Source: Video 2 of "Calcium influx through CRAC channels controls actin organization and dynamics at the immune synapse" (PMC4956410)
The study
The authors let human T cells settle on glass coated with anti-CD3 antibody, which triggers the T cell receptor so that the cell forms a synapse-like contact with the glass. They film calcium channel proteins, endoplasmic reticulum (ER) and actin at this contact, and test how they affect one another.

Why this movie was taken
To follow STIM1 and actin together in one cell. It shows a Jurkat T cell on anti-CD3 glass, with no drug mentioned. STIM1, the ER calcium sensor that gathers at ER-plasma membrane junctions and opens the Orai1 calcium channel, is tagged with mCherry (left panel, grey). Actin is tagged with GFP (centre panel, grey). The right panel is the merge: STIM1 green, actin red. TIRF microscopy shows only about the 200 nm nearest the glass, so structures can fade by moving away from it. Frames were acquired every 5 s; there is no printed clock. The calcium level in the bath is not stated for this movie. Scale bar 5 µm.

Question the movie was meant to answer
How are STIM1 and actin arranged across the contact, and how, if at all, do their positions and movements relate over time?

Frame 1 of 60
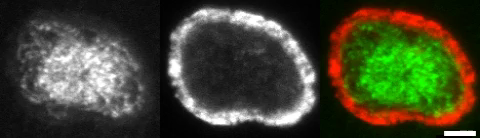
This Jurkat T cell has already spread and polarised its contact: anti-CD3 on the glass has engaged the T cell receptor, and the cell has built a synapse-like footprint about 20 µm across. Actin-GFP forms a closed, lumpy peripheral band about 2 µm wide, probably the branched lamellipodial network. In other T cells, this network polymerises at the edge and flows inward, then is taken apart, leaving a centre poor in actin. Here too the interior is dim, with only faint traces of actin.

STIM1-mCherry occupies that cleared interior. Normally, receptor signalling produces IP3, which empties the ER; STIM1 then loses its lumenal calcium, oligomerises and traps Orai1 at ER-plasma membrane junctions, letting calcium in. STIM1 is densest centrally as grains and short strands, while looped, tubule-like profiles reach toward the inner border of the actin band. That mixture suggests STIM1 at junctions together with STIM1 still spread along ER tubules, but one frame cannot say how much is activated. Because TIRF shows only ER close to the glass, the band may lack STIM1 because ER is excluded or held higher up.

The movie can test whether STIM1's boundary follows the actin band as it moves; correlation alone will not show which one drives the other.

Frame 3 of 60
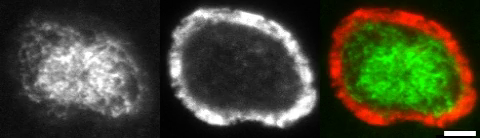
The actin band is turning over like a treadmill while the footprint holds its size. Bright patches around the ring shift inward by a few tens of nanometres per second, as expected if polymerisation at the edge and inward flow nearly balance. Frames 5 s apart make this a rough rate, but the direction agrees with tracked actin in other Jurkat synapses, which averages about 90 nm/s and slows toward the centre (PMC2912367). The lower-right lobe pushes out by about 0.2-0.3 µm with its actin still dense, while the neighbouring indentation persists; that is probably a local excess of branched assembly.

STIM1 keeps its boundary inside the band and has not visibly moved into the advancing lobe, so this small edge movement is not matched by ER near the glass. Loops at the left margin change shape, but the central pattern, including a small STIM1-poor spot near the middle, hardly changes over 10 s. Much of this central pool therefore sits in stable ER or at junctions, while the peripheral loops are probably mobile tubules. Microtubules may guide those, since STIM1 and EB1 together extend ER tubules in other cells (PMC7090928), but they are unlabelled here.

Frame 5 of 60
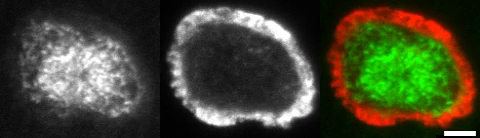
The cell is shifting its edge activity around the ring, with assembly rising in some sectors as it wanes in others. The left margin becomes scalloped: parts of it advance by up to about 0.4 µm in the last 5 s while neighbouring parts draw back, so there is little net gain. Actin there becomes broader but less dense, as if newly built, still sparse network were forming the lamellipodium. On the right, the lobe that had advanced draws back by about as much, a dense patch just above it thins, and the upper-right shoulder brightens. The lobe's earlier growth was therefore a brief local burst, probably of Arp2/3-driven branching.

The band's inner border barely moves, and STIM1's outer limit stays with it rather than following the scalloped edge. If ER is tied to actin here, the inner border looks the likelier reference than the leading edge. Inside, the central STIM1 pattern stays essentially the same while the loop at the right margin persists, so this ER is stable on the 10 s scale even as the lamellipodium beside it changes. Its grains could be junctional clusters or stable tubules close to the glass.

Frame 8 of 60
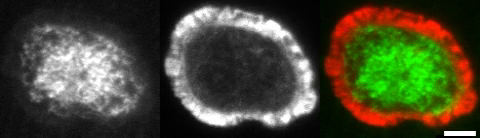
The cell is pushing out its left margin and starting to widen the actin ring inward. The scalloped left edge advances by about 0.4 µm on average, and by about 1 µm at its tip, within 15 s as the sparse bulge fills into a dense block. This is the largest edge movement so far and fits branching continuing behind a new edge. The lower-right lobe pushes out again by about 0.2-0.5 µm, mostly in the first 5 s, so its activity is pulsed. Along the right flank, an actin-poor gap opens in the first 5 s, and a row of dense foci separated by dim gaps replaces the more even band. Branched assembly may fire in patches while older network comes apart between them, though a ruffle lifting off the glass would also dim those spots.

The inner border of actin also creeps toward the centre by roughly 0.3 µm, more on the right. STIM1's outer limit on the right draws in by about half a micron over the same 15 s, the first sign that peripheral ER moves with this inner border. STIM1 does not enter the actin-poor gaps, and the central STIM1 pattern and its boundary hold, so only the sparse outer ER is affected.

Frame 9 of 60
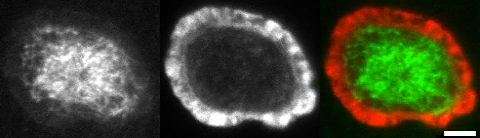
The upper actin band thins within these 5 s while dense network persists elsewhere, so the balance of assembly and disassembly is still being set sector by sector. Along the top, the even, dense band gives way to paler network with an actin-poor pocket behind a thin strip at the cell edge. Older network is probably coming apart there while some polymerisation continues at the membrane, although a ruffle lifting off the glass could look the same. Actin stays dense in the lower-left patch and lower-right lobe, so bleaching or a focus change alone would not explain the loss.

STIM1 does not enter the thinned sector, and the band's inner border there hardly moves. Inside, the central STIM1 pattern is almost unchanged; some strands appear to fan out from the small STIM1-poor spot near the middle, which has been there since the start. ER tubules spread along microtubules from a centrosome near the synapse could give this layout. In a companion movie of another Jurkat cell, EB1-tipped microtubules do radiate from a focus inside the contact, but here both are unlabelled, so this is a guess.

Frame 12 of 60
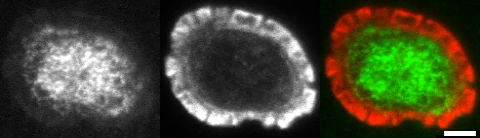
The cell is laying down a second, paler actin zone inside its lamellipodium, and this zone moves toward the centre. Over these 15 s the inner actin border advances inward by about 0.3 µm overall and 0.5 µm on the left, where faint lines follow the curve of the rim. The fringe may be older network carried in by retrograde flow, or contractile arcs like those in other Jurkat synapses; myosin is unlabelled, and GFP-actin labels such arcs poorly (PMC5560663), so they may be denser than they look.

Farther out, actin remodels in short local cycles. At the top, the pocket partly fills within 5 s, then reopens and by 15 s is framed by denser actin. My earlier reading of steady thinning there was too simple. An upper-right patch hollows out, while foci on the right flank merge into a longer block. Alternating branching and disassembly would do this, though membrane arching off the glass could also make enclosed pockets.

Sparse STIM1 at the lower left draws in by a few tenths of a micron with the actin border. The loop at the right margin opens and dims, but the STIM1 on its outer side stays in place. The central mesh and its STIM1-poor spot hold.

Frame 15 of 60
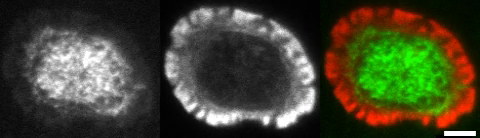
The lamellipodium is now organised as radial units while the paler zone behind it keeps advancing inward. The fairly continuous lower-left band splits within 5 s into dense blocks divided by dim radial clefts, which persist while the footprint keeps its size. Branched assembly probably fires in neighbouring bursts, although small radial membrane folds would look similar. The enclosed pocket at the top fills and is replaced by a dense wedge at the edge. The dense focus above the right-hand notch hollows from its inner side, and the lobe below loses actin behind its rim, consistent with assembly at the membrane and disassembly further in.

Inside the rim, faint lines following its curve appear at the left and top, which favours actin arcs over merely thinning network. At the left and upper left the inner actin border moves in by a further 0.4-0.6 µm.

Sparse peripheral STIM1 also draws in, by about 0.3-0.4 µm at the left and right, while the dense core keeps its size. At the right, STIM1 from the outer side of the old marginal loop is left behind as a distinct process in pale actin. It did not grow outward; the ER around it withdrew. Two ER loops at the lower right persist, and the central pattern barely changes.

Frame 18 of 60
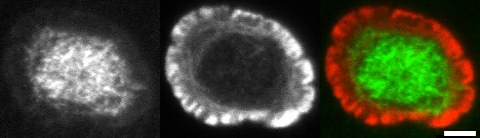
The cell is now showing two actin systems: a fast-cycling lamellipodium and a slower arc zone that is still moving inward. Actin in the outer 2 µm travels inward roughly twice as fast as actin 2-4 µm from the edge, where it moves at about 20-30 nm/s. Slowing toward the centre is also measured in other Jurkat synapses (PMC2912367). At the top, the dense wedge hollows from within over 10 s, leaving an actin-poor pocket between a thin edge strip and an inner line. This sector emptied and refilled earlier, so it probably alternates between branched assembly and disassembly, although membrane lifting off the glass could contribute. The upper-right hollow meanwhile fills within 5 s and consolidates, while the radial clefts at the lower left persist.

Behind the rim, fine curved lines become clearer along the left and top. This strengthens the case for arcs, perhaps contractile bundles.

Densest STIM1 stops near the inner edge of this arc zone, with only sparse STIM1 extending into it at the left and upper left. That sparse fringe draws in slightly again. The arcs may therefore limit or sweep the ER better than the lamellipodium does, but the match is only spatial and temporal. The right-hand ER process keeps its site in pale actin.

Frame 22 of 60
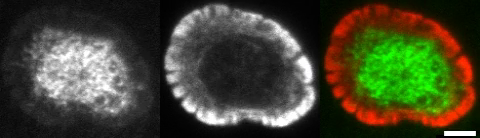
The cell is consolidating its lamellipodium into fewer, broader actin units as its inner actin border comes to rest. At the lower left, several narrow blocks give way to wider ones, and clefts now divide the left margin too, one persisting for about 15 s. Above the right-hand notch, the block opens from its inner side within 5 s, then becomes solid over the next 15 s. The lobe below becomes actin-poor behind its rim while its edge stays dense, so assembly probably persists at the membrane as older network comes apart, although lifting off the glass could also contribute.

Curved lines along the left and top become harder to separate from diffuse network, leaving mainly the innermost line on the left. That line has reached about 6 µm from the centre, some 2 µm inside where the band's inner border began.

Dense STIM1 still stops near that inner border, and the sparse fringe at the left and lower left draws in by another 0.3-0.4 µm. The right-hand ER process shortens to a compact spot at the same site. A junction that holds this patch of ER near the membrane while its tubule moves or thins would explain this. Along the right, several ER loops sharpen, suggesting a locally stable tubular network.

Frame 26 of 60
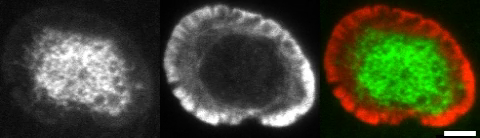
The cell is joining neighbouring lamellipodial units on its right flank while losing actin elsewhere. The cleft between the right-hand block and the lobe below fills within 5 s, the notch smooths out, and by 20 s one dense strip runs along that edge. Assembly probably spread sideways into the gap, although membrane settling back onto the glass would look similar. Just above, the upper-right shoulder thins and a rounded pocket opens behind its rim, another local cycle.

At the lower margin, the thin actin rim across the old indentation disappears and the notch deepens, leaving a sharp step at the lobe. Local edge retraction is likely, but lifting is possible.

The inner lines sharpen again along the upper left, so this zone fluctuates rather than simply dissolving into diffuse network.

STIM1's outer limit has nearly stopped drawing in, as has the inner actin border. STIM1 neither retreats noticeably beside the deepening notch nor follows the filling flank, and the lower-right ER loops, the right-hand spot and the central pattern all persist. Fast edge remodelling and ER position therefore remain uncoupled over 20 s.

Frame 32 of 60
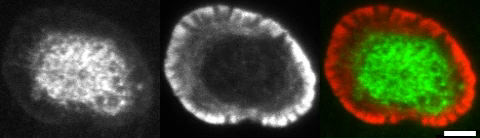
The cell has extended its dense actin strip upward along the right flank, but through a break and repair: a radial cleft opens above the strip within 5-10 s, narrows, and is bridged by 25-30 s. Branched assembly probably spread across the gap, although membrane settling back onto the glass could contribute. The strip's inner border becomes toothed, the lower-right lobe divides into radial blocks, and new clefts cut the top, so merging and splitting proceed together around one footprint. The inner line blurs again into diffuse network, supporting a fluctuating arc zone.

On the left, faint STIM1 processes reach outward, and a small spot appears about 1.5 µm from the cell edge for roughly 5-10 s, near a radial cleft. The outer lamellipodium therefore does not exclude STIM1 absolutely; a tubule carried by a growing microtubule is possible, but unlabelled. At the upper left, sparse STIM1 draws in by about half a micron more. The two lower-right ER loops and the right-hand STIM1 spot hold their positions as nearby actin changes, and the spot brightens. That is consistent with local anchoring, perhaps at junctions.

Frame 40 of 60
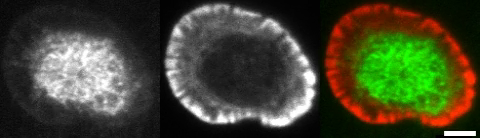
The cell is breaking up the right-hand actin strip it had just bridged, and the clefts appear to start from the inside. An actin-poor notch opens behind the rim within 5 s, reaches toward the edge by 15-20 s, and with a second cleft below isolates a block that persists to 40 s. Disassembly of older network, outpacing branching at the membrane, would give this order, though a membrane fold growing outward is possible. As the dense strip narrows, pale network widens behind it, while the lower-right lobe's radial blocks fuse.

STIM1 enters neither new cleft. The STIM1 spot beside this flank dims by about half after 20-25 s but keeps its place to within a few tenths of a micron, so less STIM1 collects there or the ER lifts slightly, while the site itself endures.

Centrally, the small STIM1-poor spot remains where it was, still about 30% dimmer than its surroundings, with strands around it. Something fixed near the contact, such as a centrosome or another organelle holding ER away from the membrane, would explain a gap this stable, but neither is labelled.

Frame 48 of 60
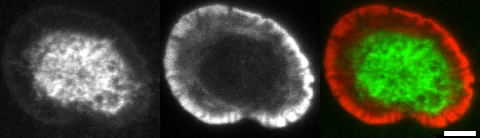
The cell is healing the clefts on its right flank while trimming the block they had isolated. Within about 15 s that block narrows from its inner side and joins its upper neighbour, and by 40 s one thinner, scalloped strip runs along the edge. Branched assembly probably bridges the gaps while disassembly removes older network behind, though membrane settling back onto the glass could also close clefts. On the left, radial blocks broaden and blend into a more even band, so the radial pattern is reversible.

Along the upper inner border, a denser actin band appears by 20 s and persists, probably the fluctuating arc zone condensing again.

STIM1's dense boundary holds. The STIM1 spot in the pale actin on the right is present throughout, brightening and dimming at one site, with a faint process linking it to the main domain at times. A fixed ER-membrane junction fed by a changing tubule explains this better than repeated re-entry along a track, although dipping in and out of the TIRF layer could modulate its brightness. The central STIM1 pattern and its STIM1-poor spot also persist.

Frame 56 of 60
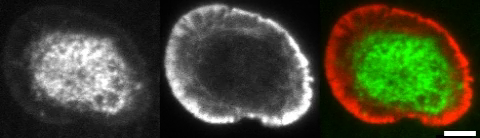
The cell is thinning its lamellipodium along the upper right while condensing actin further in. From the upper right down the flank, the dense rim narrows, and by 25 s fine actin lines curve parallel to the upper margin, staying visible to 40 s. Disassembly of older network, with some filaments reorganised into arcs, would explain this. Inward movement of actin also appears slower than in the first half of the movie, so weaker assembly at the edge may contribute. On the right, a blunt bump narrows within about 20 s into a small actin-rich spike that persists, perhaps a short bundle left as the neighbouring edge draws in by about 0.3 µm.

At the lower notch, actin is lost by 15 s, then a thin rim and foci return, so this indentation can rebuild actin without filling out.

The inner actin border eases outward by roughly 0.3-0.5 µm at the left and upper right, yet STIM1's boundary stays put there. Once gathered, the ER does not promptly spread back, as expected if something besides the actin border, perhaps junctions, holds it. The right-hand STIM1 spot stays at its site and brightens, and the central pattern is the steadiest so far.

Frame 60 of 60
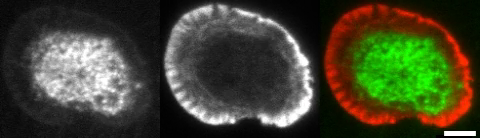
The cell again divides its lower-left lamellipodium into radial units while the arc behind it holds still. A broad dense block loses its inner part within 5 s, and over the next 15 s regularly spaced dense wedges separated by clefts spread along this margin. This sector split and merged earlier, so the pattern recurs, probably through patchy branching and disassembly, although small membrane folds remain possible. Actin is lost again at the lower notch, so its rebuilt rim was short-lived.

The thin inner actin line at the lower left keeps its place throughout, close to the outer limit of dense STIM1, which also stays put. The right-hand STIM1 spot and the central STIM1-poor spot both persist, each still at the site it has occupied for most of the movie, so the ER near the membrane is far more stable than the actin around it.

Across the movie, STIM1 and dense actin occupy largely complementary zones. The sparse outer STIM1 drew in as the inner actin border advanced during the first 100 s or so, then both largely settled, while the fast-changing edge had no visible STIM1 counterpart. Whether actin sweeps and confines the ER would need perturbation to test.

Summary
T cell receptor engagement by anti-CD3 maintains a contact with branched actin probably polymerising at the edge, network flowing inward, and STIM1-bearing ER near the membrane in the actin-poor centre. At 0 s, actin forms one compact band about 2 µm wide, and sparse STIM1 loops reach its inner border. From about 30 s to 100 s a paler inner actin zone with curved lines, probably arcs, spreads inward by up to 2 µm at the left, while the footprint grows only about 2%. Actin moves inward throughout, roughly twice as fast in the outer 2 µm (about 40-80 nm/s) as behind it (about 20-30 nm/s), and seems slower late on. Over the same period the sparse outer STIM1 draws in by about 1-1.5 µm at the left, lower left and right, and little at the top and bottom; the upper left finishes later, by 155 s. The dense STIM1 core does not shrink, and at the top fills out slightly. The lamellipodium meanwhile splits into radial units and merges: clefts open on the right by 195 s, heal by 235 s, and the lower left divides again by 295 s. The upper-right rim thins. Within the core, STIM1 changes slowly, with recognisable loops and gaps lasting minutes.

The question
Largely answered for arrangement, partly for movement. Dense STIM1 fills the centre and dense actin rings it, with little overlap (frames 1, 18, 40, 60). The zones meet in pale actin, where sparse STIM1 processes enter. Their movements relate on the slow scale: between about frames 5 and 22, the inner actin border and the outer STIM1 fringe both move inward, then largely settle. The match is imperfect, because the sectors do not shift in proportion and STIM1 does not spread back when the actin border later eases outward. On the fast scale, edge bulges, pockets and clefts come and go without a matching STIM1 response. Retrograde flow may sweep the ER inward, and in a companion movie of another cell actin arcs and clefts appear after calcium is restored, so ongoing calcium entry could drive the early change here. This single unperturbed cell, with unstated calcium, cannot show cause, and TIRF cannot separate exclusion from ER held higher.

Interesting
1. Lamellipodial actin repeatedly divides into radial units, and some right-flank clefts appear to open from the inside (frames 32-40). Local disassembly could outrun branching. The pattern is certain, the mechanism weak, since membrane folds could look similar. Test: a membrane marker with faster TIRF, then Arp2/3 inhibition.

2. A small STIM1-poor spot near the middle stays in nearly the same place throughout, about 30% dimmer than its surroundings. A docked centrosome or another organelle may keep ER from the membrane there. In a companion movie EB1-tipped microtubules radiate from a focus in the contact. High confidence in the spot, low in the cause; a radial strand layout around it is not established. Test: label tubulin and centrosome, depolymerise microtubules, and use an EB1-binding-deficient STIM1.

3. STIM1 stays at one right-hand site outside its main domain. It begins as the outer side of a marginal ER loop, is left behind when the surrounding ER draws in (frames 8-15), and becomes a spot that brightens and dims without moving more than a few tenths of a micron. An outlying ER-plasma membrane junction resisting the inward sweep is the best guess. High confidence in the persistence, moderate in the interpretation. Test: image Orai1, a junction marker and a general ER marker there, with local calcium imaging.

